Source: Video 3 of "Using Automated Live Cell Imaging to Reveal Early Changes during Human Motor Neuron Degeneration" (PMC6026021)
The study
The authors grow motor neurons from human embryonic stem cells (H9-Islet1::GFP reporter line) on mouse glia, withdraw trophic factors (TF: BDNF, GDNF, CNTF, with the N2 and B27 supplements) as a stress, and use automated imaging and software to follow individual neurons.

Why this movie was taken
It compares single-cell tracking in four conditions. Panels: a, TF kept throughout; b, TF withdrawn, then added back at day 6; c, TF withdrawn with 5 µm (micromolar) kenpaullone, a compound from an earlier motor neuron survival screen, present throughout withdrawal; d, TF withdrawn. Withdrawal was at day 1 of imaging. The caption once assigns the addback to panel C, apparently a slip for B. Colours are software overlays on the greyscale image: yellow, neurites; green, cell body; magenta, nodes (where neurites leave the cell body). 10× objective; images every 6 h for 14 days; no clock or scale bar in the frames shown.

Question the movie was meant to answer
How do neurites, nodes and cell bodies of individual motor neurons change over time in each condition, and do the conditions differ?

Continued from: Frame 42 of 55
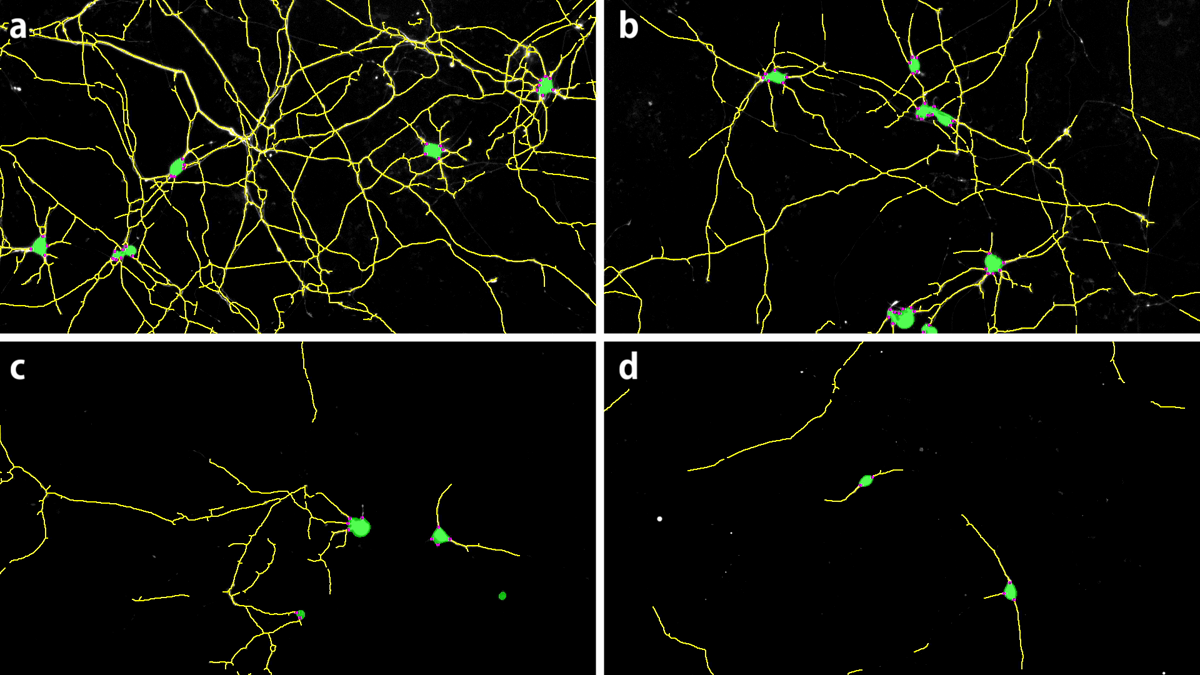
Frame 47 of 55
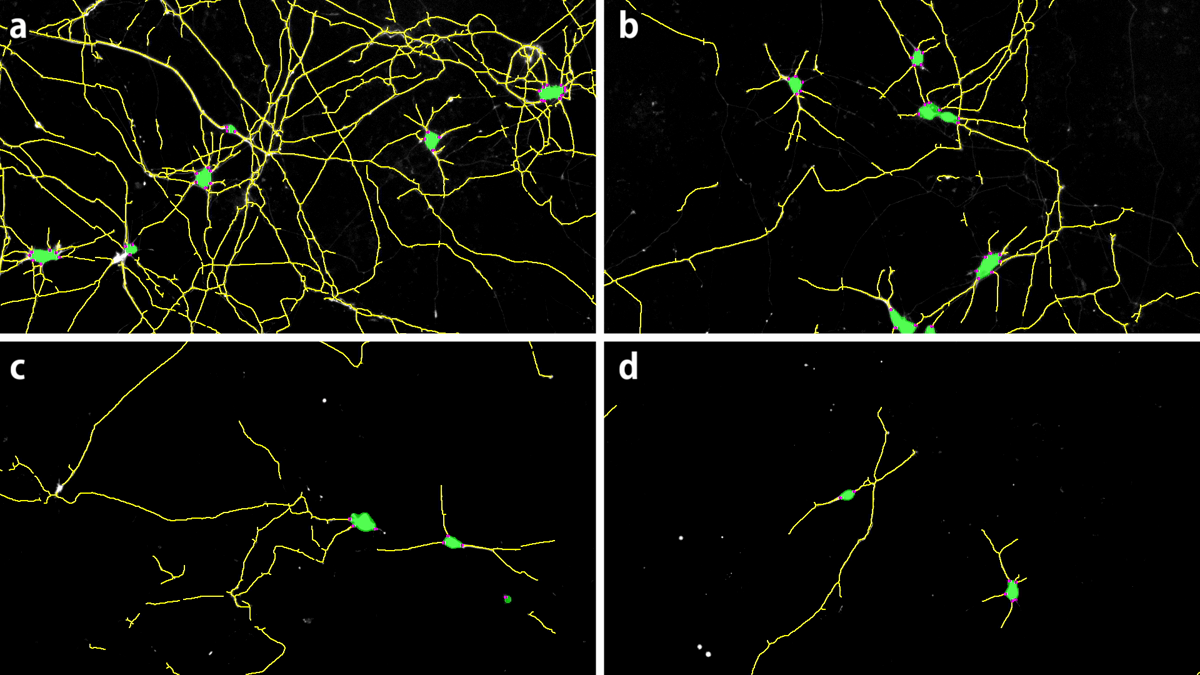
In d, the factor-deprived neurons keep growing but cannot hold what they build. The lower neuron loses most of its new upward process within the first 6 h and its downward axon over the next day, ending with a few short processes, so the new axis I described was brief. The old axon to the upper edge also fragments and is gone within 12 h, leaving puncta; it had outlasted the top neuron's visible soma by four days, so it was probably still fed by a cell beyond the edge until now. Yet another axon advances steadily from the lower edge past the central neuron, which touches it and lengthens a process beyond, so neighbours differ in growth capacity.

Addback does not guarantee robust neurites: in b, the upper-left neuron's two long neurites drop out of the trace within 12 h but remain as faint, beaded threads on the same routes, so they thinned or lost GFP rather than detached. The soma becomes compact and multipolar, while the edge neuron branches anew.

In c, the right neuron extends a leftward neurite and its soma flattens along that axis. A long neurite from the upper edge appears at the left arbor in the last 6 h. A small process-bearing body drops out, leaving a dim remnant.

In a, the central-left soma moves toward the axon hub and becomes multipolar. The left pair's missing lobe is only untraced, as it stays bright.

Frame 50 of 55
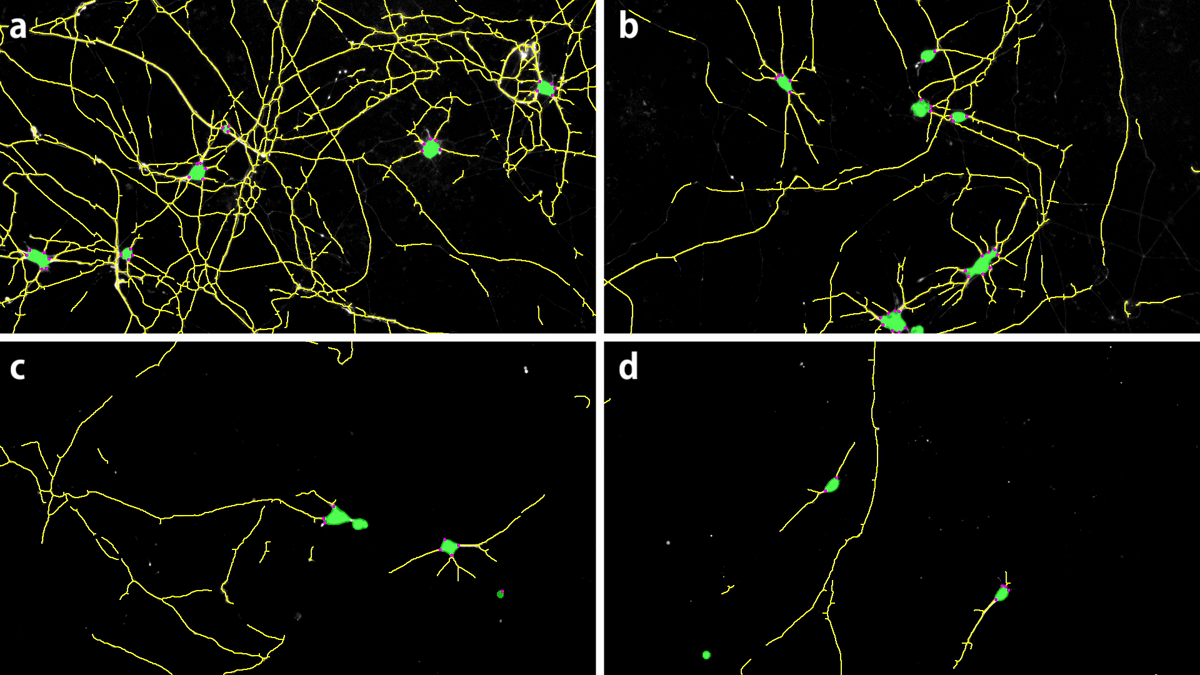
Without factors, neighbouring neurons in d still diverge. An axon lengthens to the upper edge mostly between 6 and 12 h, straightening as if under tension, and forks below, so its source cell still supports assembly and transport. The central neuron loses contact with it and draws away; the lower neuron trades several short processes for one long one. The small process-free "body" newly detected lies where bright puncta already sat, so it is probably debris, not a new neuron.

In b, the lower neurons become more multipolar, and the joined central somata pull apart, staying linked by a process. A right-hand neurite reaches the upper edge over 12 h, then loses its lower link. The new arc followed a faint existing neurite, so it is not growth.

In c, a small lobe re-emerges beside the upper soma, favouring overlap over death for the body I reported lost. The right neuron swaps its upward process for short lower ones, and a long left branch breaks.

In a, puncta appear locally, but the network persists.

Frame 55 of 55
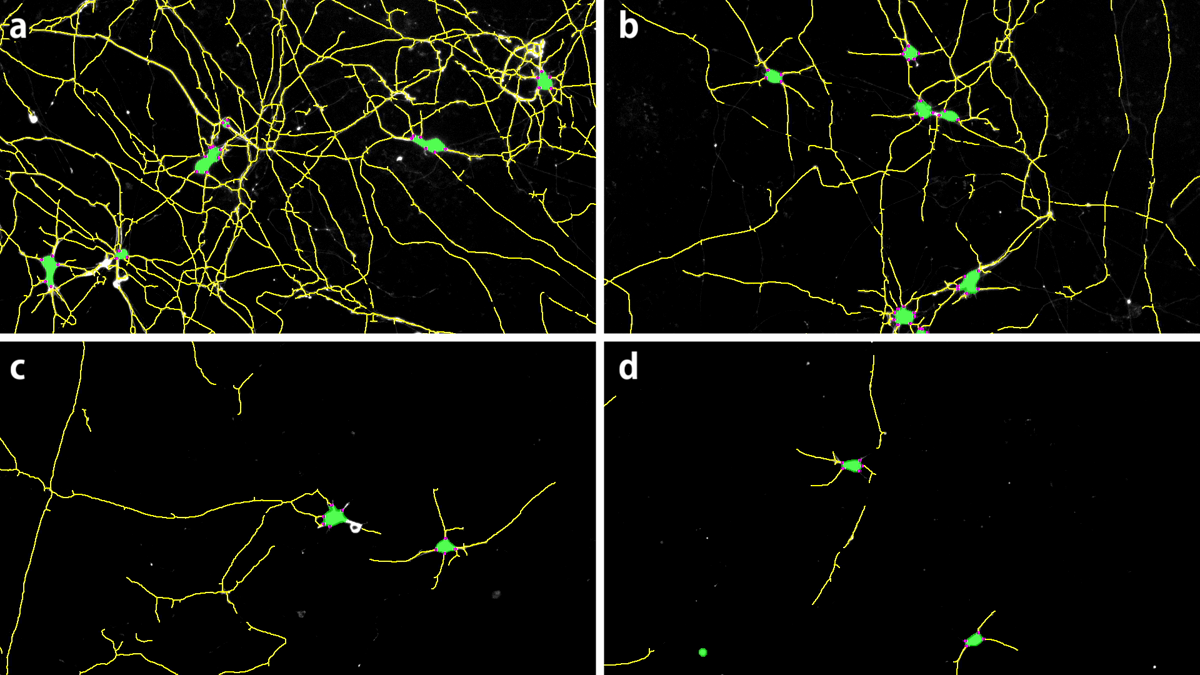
At the end, factor loss in d has left living somata with little stable arbor. The long axon breaks mid-course within 6 h, loses its lower fork over the next 12–18 h, and leaves an isolated distal length that persists for about a day. This resembles slow Wallerian-like degeneration, though dimming could widen the gap. The central neuron meanwhile becomes multipolar, and the lower soma glides along its long process, then sprouts short ones, so growth machinery survives.

In c, left-hand branches give way to puncta, then a long neurite appears from the upper edge within 6 h and later reaches the lower edge. The neuron's lobe becomes a bright, untraced ring, so it may be a swollen or looped process, weakening my overlap reading.

In b, neurons lose some short processes while longer links form. In a, somata elongate within a lasting network. Overall, neurite maintenance fails before soma survival, least in a and most in d. With one field each and unequal starting neurons, the benefit of addback or kenpaullone remains suggestive.

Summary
Trophic signals, known from other work to act through TrkB and gp130-linked receptors among others (PMC10483118), let motor neurons keep what they grow. The fields began with one to four polarised neurons (frame 1). Background falls in steps every three days in a (frames 4, 16, 28, 40), probably medium exchanges; it disappears from b, c and d at frame 4 (withdrawal) and returns in b at frame 28 (addback, day 6.75). Deprived neurons kept building arbors for about five days after withdrawal, probably on residual and glial support; b and d had equal traced length at frame 26. With factors, a built a dense network by day 8 (frame 33), which lasted to day 13.5 (frame 55), partly from neurites entering the field. In d, neurites broke or shortened from about day 6.75, several somata vanished, and the survivors regrew processes that rarely lasted. In b, neurites grew and interconnected through day 10 (frame 42), then traced length plateaued as some neurites thinned to faint threads. In c, arbor length stayed level from day 7, as growth balanced breakage, while small bodies dropped out.

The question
Partly answered. Neurites change most. At frame 55 traced length in a, b and c is about 23, 10 and 4 times that in d, whereas frame 18 barely separates the fields. Somata are mostly retained in a and b, but d falls from about seven bodies (frame 18) to two process-bearing ones (frame 55), some perhaps by leaving the field. Nodes change less but do separate: d's total falls from about 25 (frames 16–20) to 6–7 in the last days; per body, nodes rise to about five in a and four to five in b, but stay near three to four in c and d. Benefit from addback is suggestive: b and d diverge from frame 27, at about the time of addback, yet b's growth rate was the same before and after it. Kenpaullone may stabilise total length, but does not stop local loss. Each condition has one field, starting cells differ, and dim neurites are hidden in c and d by the black background.

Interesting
First, starved neurons in d repeatedly regrow and lose processes (frames 33–55). Maintenance may fail before growth capacity does. I am moderately sure; dimming mimics some losses, as in b, where untraced neurites persist as beaded threads. Test by imaging a membrane-targeted reporter and microtubule plus-ends every few minutes, with and without factors.

Second, axons in d differ in how long they outlast their link to a visible soma. One detached segment lasted about 18 h (frames 13–16), yet the top neuron's axon stayed whole for four days after its soma vanished (frames 26–42). The first resembles Wallerian-like degeneration; the second probably stayed attached to a cell beyond the field. I am sure of the times, unsure of the mechanism. Test with wider fields, SARM1 knockout, an NAD+ sensor and laser-cut axons as controls.

Third, somata become spindle-shaped and glide along their own processes to a branch point (c by frame 35, d near frame 25). This could be nucleokinesis, or passive pulling by neurite tension. I am confident of the movement, not the cause. Test by imaging nucleus and centrosome, inhibiting dynein or myosin II, and cutting the leading process.

